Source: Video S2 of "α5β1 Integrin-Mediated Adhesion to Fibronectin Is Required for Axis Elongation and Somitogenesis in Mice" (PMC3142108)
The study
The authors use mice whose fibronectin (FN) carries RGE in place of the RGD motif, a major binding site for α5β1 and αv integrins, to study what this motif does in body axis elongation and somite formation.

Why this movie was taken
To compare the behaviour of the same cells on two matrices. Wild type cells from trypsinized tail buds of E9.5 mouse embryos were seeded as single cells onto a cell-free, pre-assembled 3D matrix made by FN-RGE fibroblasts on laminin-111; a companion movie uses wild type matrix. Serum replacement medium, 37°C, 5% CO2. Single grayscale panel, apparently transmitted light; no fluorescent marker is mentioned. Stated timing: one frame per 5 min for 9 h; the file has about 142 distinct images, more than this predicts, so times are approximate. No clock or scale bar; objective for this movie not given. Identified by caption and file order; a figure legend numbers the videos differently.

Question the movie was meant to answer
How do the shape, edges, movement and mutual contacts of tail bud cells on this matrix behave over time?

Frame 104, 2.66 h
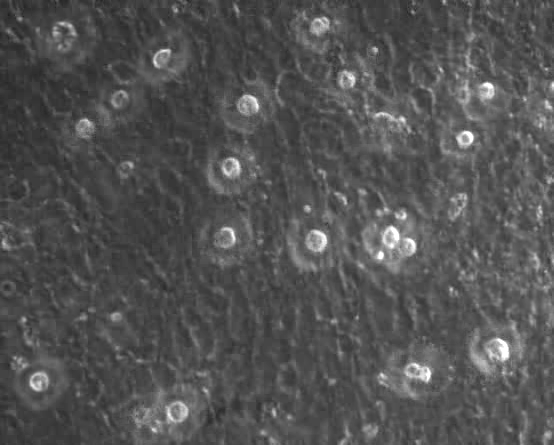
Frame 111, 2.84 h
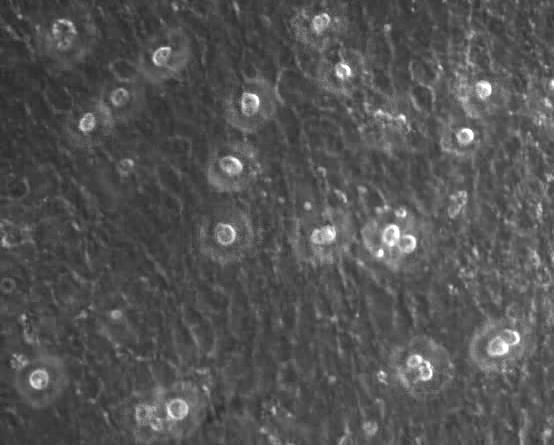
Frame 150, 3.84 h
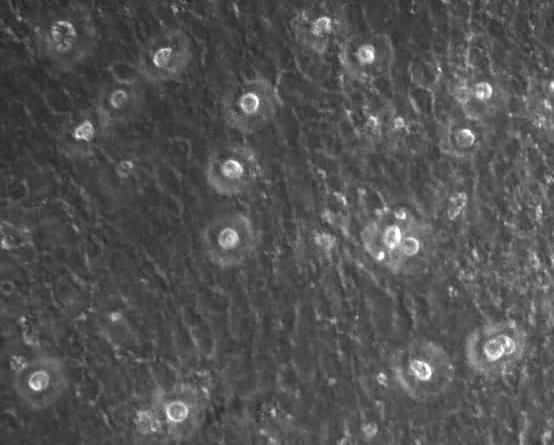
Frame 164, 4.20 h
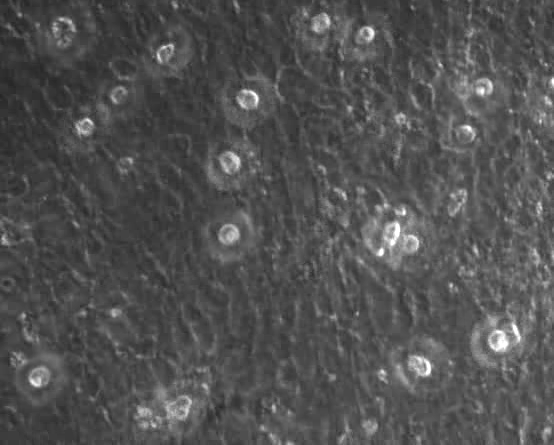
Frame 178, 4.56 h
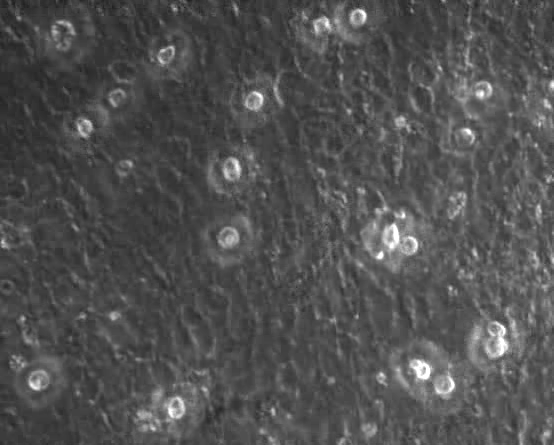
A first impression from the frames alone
The central cell may have divided and its daughters then spread; the division reading was perhaps dropped too early. Frames: the cell stops blebbing and is a large smooth sphere at 2.30, 2.55 and 2.66 h. It becomes two similar lobes at 2.81-2.84 h. At 3.33-3.58 h a clearly smaller sphere sits at the old site with a separate low granular patch just above it, and by about 4.1 h both are low. Knowledge: dividing cells round up smoothly, split into two bodies of about half the volume, and the daughters re-spread. Inference: one daughter flattened first (the patch) and the other stayed round until about 3.8 h. This would explain both the small size of the 'recovered' body and the two diverging edges later. It also raises the idea that exit from mitosis is a moment when these cells can spread without RGD. Against it, the notes read the lobes as merging by 2.91 h, and a bleb cycle followed by flattening remains possible.

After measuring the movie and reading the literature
One rounded cell probably splits, then flattens
On a matrix lacking the main integrin-binding motif of fibronectin, 1 of 13 rounded mouse tail bud cells followed suddenly became two bodies and left a smaller one before flattening, which is probably a cell division, but without a nuclear label this is unproven and nothing shows that division caused the flattening.

Two tests this claim needs cannot be run: there is no nuclear label to prove division, and one candidate division gives no rate for spreading after mitosis. One control came out against the strongest argument. I followed 13 rounded cells; 4 of the 12 others also shrink to 0.43-0.65 of their former size, by two measures, with no split. A smaller remainder therefore does not by itself mean halved volume.

What is seen. The central cell blebs until about frame 85, then is a smooth sphere of 441-477 px. Between frames 106 and 107 it becomes two similar bodies with a waist. Total area is 1.29 times the sphere, where two half-volume balls predict 1.26; the lobes are about 288 and 227 px. One lobe then becomes a crescent and a granular strip while the other stays round. The round body varies between about 221 and 315 px and disperses at frames 150-157. Later, two moving edges diverge from the site over quiet matrix. Sudden two bodies followed by a small remainder occur in 1 of 13 cells, by a criterion set after the fact.

What is inferred. The simplest reading is one division, about 65% likely, with the halves flattening roughly 15 and 60-70 minutes later. Both being living, spread daughters is about 45%. The objection that the lobes simply re-merge is not borne out, since the body with a crescent gets smaller. The chief rival is a large constriction or bleb in a cell that then sinks flat: the lower-right cell becomes two-lobed with a similar area gain and compacts, and the upper-right cell takes a lobe back. The patch also lies on an older faint feature.

What is untested. Nothing shows that leaving mitosis lets cells spread without RGD. The upper-right cell flattens with no clean division. On wild type matrix one clear division is followed by quick re-spreading, but that cell was spread beforehand, and a round cell there spreads with no division seen.

In print. The passages read do not mention the event. Fig. 5E and F crop this same field; the cell is in E and gone from its place in F, without comment. Embryo mitotic counts are unchanged without RGD, so a division is unsurprising. Unequal re-spreading of daughters and its link to adhesion are known in MCF10A cells. What remains new is one probable, ordinary case.

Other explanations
1) Large bleb or constriction, taken back, after which the same cell sinks flat (~25%). For: the lower-right cell is two-lobed at frames 101-120 (500-678 px against 420-480) and compacts; the upper-right cell swings a lobe round and rejoins; 4 of 12 cells lose apparent size with no split. Against: after its episode the lower-right cell's threshold area is unchanged (454-496) and its outline only a little smaller (~292-362 against 323-380), whereas the central body falls to ~0.5-0.7 and a separate strip parts from it.

2) Death by fragmentation (~6%). For: granular patch and lost brightness. Against: two similar pieces only, and edges moving for hours, if they belong to this cell.

3) Two overlapping cells parting (~3%). Against: one smooth sphere beforehand.

4) Focus or display artefact (~1%). Neighbours in the same frames are unchanged; the brightness jump is at frame 26.

5) For the later edges only: one flat cell, or the flattened upper-right cell supplying the upper edge (~40%); not separable without labels.

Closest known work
Nearest, opened: PMC7614879. MCF10A cells at 5-min intervals round up, divide and re-spread; oncogenic Ras speeds re-spreading and makes the daughters re-spread unequally, and loss of cell-substrate adhesion during mitosis mimics the phenotype. Same: division, then unequal re-spreading, with reduced adhesion. Differs: human epithelial line, no RGD mutation. Left as new: only a single unlabelled tail bud cell on FN-RGE matrix, with a lag of about an hour between the two bodies.

PMC10104879 (opened): mitotic cells can start integrin adhesion but cannot reinforce it, which prevents spreading during mitosis; compatible with spreading after it.

PMC9791049 (opened): review; integrin adhesion is needed to complete cytokinesis in many normal cells.

PMC3742740 (abstract in search only): α5 integrin and ZO-1 in cytokinesis on fibronectin.

PMC7737702 (search listing only): correction to a study of spreading on RGE fibronectin.

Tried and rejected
- Half-size remainder as proof of halved volume: rejected. A control on 12 other cells found the same fall in 4 by both measures and in 7 by threshold alone. An earlier check on two neighbours that showed no lasting fall stopped at frame 163, before one of them (left-middle) fell.
- Two-lobe area as proof: rejected; the lower-right cell reaches it and compacts.
- Granular patch as wholly new: rejected.
- Halo as a spread margin in this cell: doubtful; the ring shifts with the bright body between frames 110 and 113, so it is at least partly optical. Panel H shows that real thin margins exist on this matrix.
- First segmentation of the lower-right cell used a wrong box, redone; areas after ~frame 178 are invalid because another cell enters.
- Waist cuts at frames 113-117 unreliable, lobes overlap.
- Elongation counts in a check for the cells at the right edge, bottom and upper right are inflated by neighbours and debris and were not used.

